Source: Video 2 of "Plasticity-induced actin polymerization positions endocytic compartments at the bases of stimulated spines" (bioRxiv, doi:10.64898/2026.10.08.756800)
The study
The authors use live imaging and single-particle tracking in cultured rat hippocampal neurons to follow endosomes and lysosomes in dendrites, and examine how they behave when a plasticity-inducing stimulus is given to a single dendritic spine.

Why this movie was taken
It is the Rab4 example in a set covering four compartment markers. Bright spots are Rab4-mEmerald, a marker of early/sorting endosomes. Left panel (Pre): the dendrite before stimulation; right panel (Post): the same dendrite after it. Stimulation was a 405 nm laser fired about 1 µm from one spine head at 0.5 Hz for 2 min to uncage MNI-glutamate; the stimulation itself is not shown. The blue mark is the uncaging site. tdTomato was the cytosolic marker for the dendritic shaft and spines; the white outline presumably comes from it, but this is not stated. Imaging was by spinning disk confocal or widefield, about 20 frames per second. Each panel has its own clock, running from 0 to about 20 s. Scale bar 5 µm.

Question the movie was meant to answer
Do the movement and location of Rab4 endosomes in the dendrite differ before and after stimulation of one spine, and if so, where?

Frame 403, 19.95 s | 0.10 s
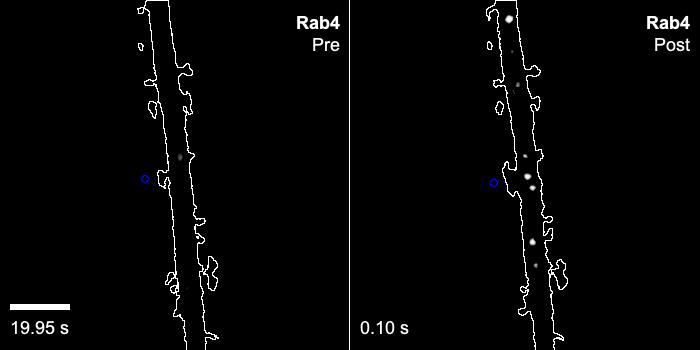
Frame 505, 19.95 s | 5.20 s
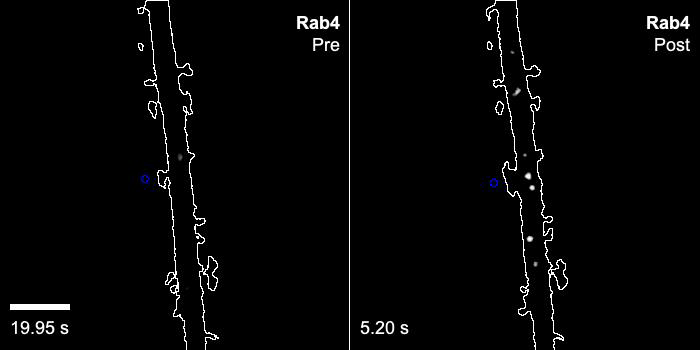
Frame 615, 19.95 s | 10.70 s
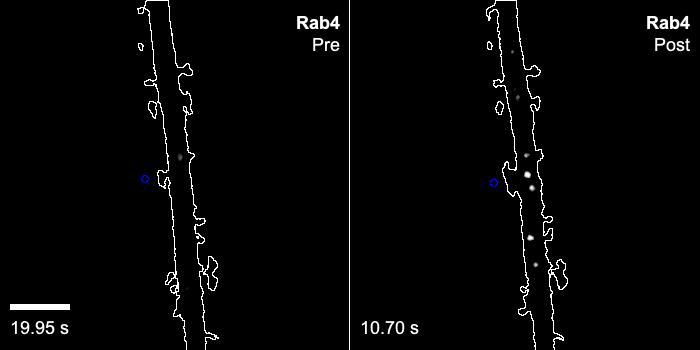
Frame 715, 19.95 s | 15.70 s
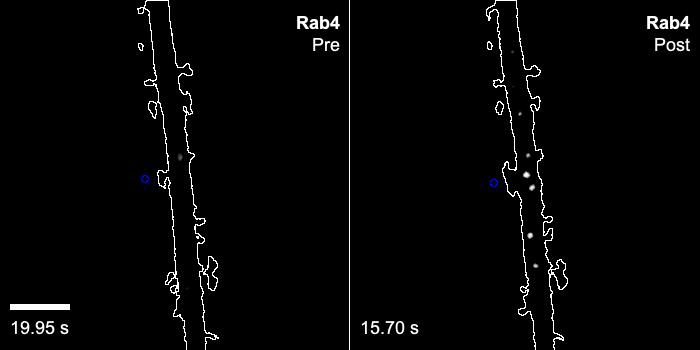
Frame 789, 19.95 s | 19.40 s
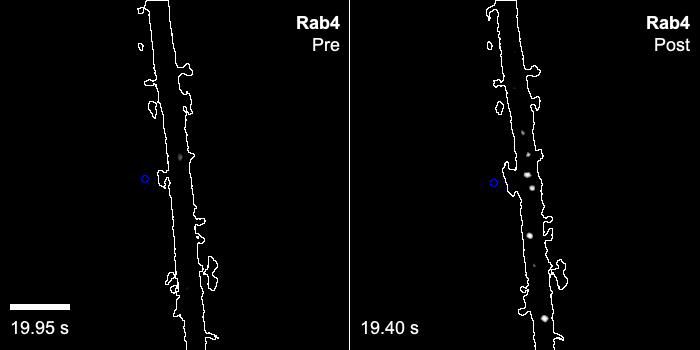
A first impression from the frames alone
Three Rab4 endosomes stay parked beside the stimulated spine for the whole Post recording without entering it. Frames: all three hold position within about 0.4 µm for 19.9 s, whereas Pre traffic at this site was mostly transit, with one lingerer. Inference: local retention at the base of the stimulated spine would place recycling membrane and receptors near the potentiated synapse without needing entry into the spine. Arrival was not recorded, and one endosome already parked here in Pre, so cause is not shown.

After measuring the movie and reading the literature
Endosomes stay parked beneath a stimulated synapse
After one dendritic spine was stimulated, three Rab4-marked compartments sat almost still in the dendrite beside it for 20 seconds and none was seen entering it, which is an example of the main result the paper itself reports.

Two things cannot be tested in this movie: what caused the arrest, since uncaging and actin were not recorded, and whether parked endosomes deliver cargo. What can be tested is whether the endosomes stay put, and they do.

Rab4 endosomes normally travel long distances along dendrites. After stimulation, three of three puncta beside the spine remain through 19.9 s, with largest excursions from the start of 0.43, 0.37 and 0.14 µm. The recording is live: another endosome in the panel moves 4.4 µm, and others leave and enter at the edges. No signal appears inside the stimulated spine, though the clipped background would hide dim material. The third punctum is dim and sits on the edge of the 4 µm window, so a strict count gives two.

Before stimulation, traffic here was mostly transit. One endosome ran in, stopped near -1.6 µm at about 9.5 s and remained, close to where the dimmest of the three later sits. It may be the same organelle, in which case it arrived before the stimulus.

The rise repeats. Persistent puncta within 2 µm go from zero to at least one in five of five stimulated movies opened (one each of Rab7, Rab11 and LAMP1, two of Rab4), and stay at one in the single mock movie. Site-specificity is less clean. Equal counts occur in 9% of off-site windows in the main dendrite and 39% in the LAMP1 dendrite. Arrest therefore spreads along the shaft, as a roughly 20 µm zone of actin growth would predict (Fig S7).

The best explanation is local loss of active transport through shaft actin polymerization. That cause rests on the paper, not on these pixels: the loss is greatest at the base segment, absent in mock stimulation, seen with endogenous Rab4 as accumulation at the base, blocked by latrunculin A, and reproduced by jasplakinolide. Numbers near the base persist at 30 min. The reader's suggestion that parked endosomes supply the synapse is supported by correlation only; the authors say positioning is not shown to be required for receptor turnover.

This is the source paper's headline finding, and Figure 1C draws these same three stationary tracks. The nearest opened earlier paper, PMC11326776, reports the same actin-dependent confinement for GluA1 vesicles; PMC6669925 reports lysosome stalling at shaft actin patches. The observation is real, its retention reading is sound, and it is not new.

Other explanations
1. Ordinary pausing unrelated to plasticity (about 10% as the full account). For: a Pre endosome stops at this site; the mock dendrite has 5 Pre and 4 Post persistent puncta, one beside its target spine; off-site windows sometimes match the site. Against: 0 to 1 or more in 5 of 5 stimulated movies, and the paper's controlled data.
2. Laser damage or poor dendrite health (about 3%). For: arrest is wider than the base. Against: puncta still move at the field edges; mock with the same optics does not arrest transport (Fig S3C).
3. Display or registration artefact (about 2%). For: clipped background, overlaid outline. Against: moving puncta in the same panel, uncorrelated jitter, sampled frame pairs all differing.

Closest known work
Source preprint 10.64898/2026.10.08.756800 (opened): same dendrite, same conclusion.
PMC11326776, Wong et al. 2024 eLife (passages opened): same uncaging approach and actin-dependent confinement in the shaft near stimulated spines; cargo is GluA1 vesicles, not Rab4 endosomes.
PMC6669925, van Bommel et al. 2019 (passages opened): lysosomes stall at shaft actin patches, often at spine bases; no single-spine LTP stimulus in the passages read. It cites Goo et al. 2017 for lysosome stalling at spine bases on local stimulation (Goo not opened, not found in search).
PMC12456950 (not opened, abstract only): Rab4 transiently active in spines during sLTP; the opening shown does not report endosome parking.
Left as new beyond the source paper: only the single Pre pause, which is minor.

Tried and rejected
Frozen or repeated frames, drift, gain and saturation were checked and rejected as explanations. A check's µm values discarded (bar joined to the outline). A check occupancy counts and Pre lingerer listing discarded (contaminated by the static outline); only its kymograph used. Zero-range 'static' tracks in a check are outline fragments; its output was cut off during Video 4, so checks were used for Videos 4 and 5. Off-site windows, other thresholds and half-recordings were then tested: they keep the Pre-to-Post rise in 5 of 5 but weaken site-specificity in the main movie and remove it in LAMP1. Off-site windows overlap, so their fractions are descriptive, not p values. Videos 1, 8, 9 and 10 were not opened (five-movie limit).

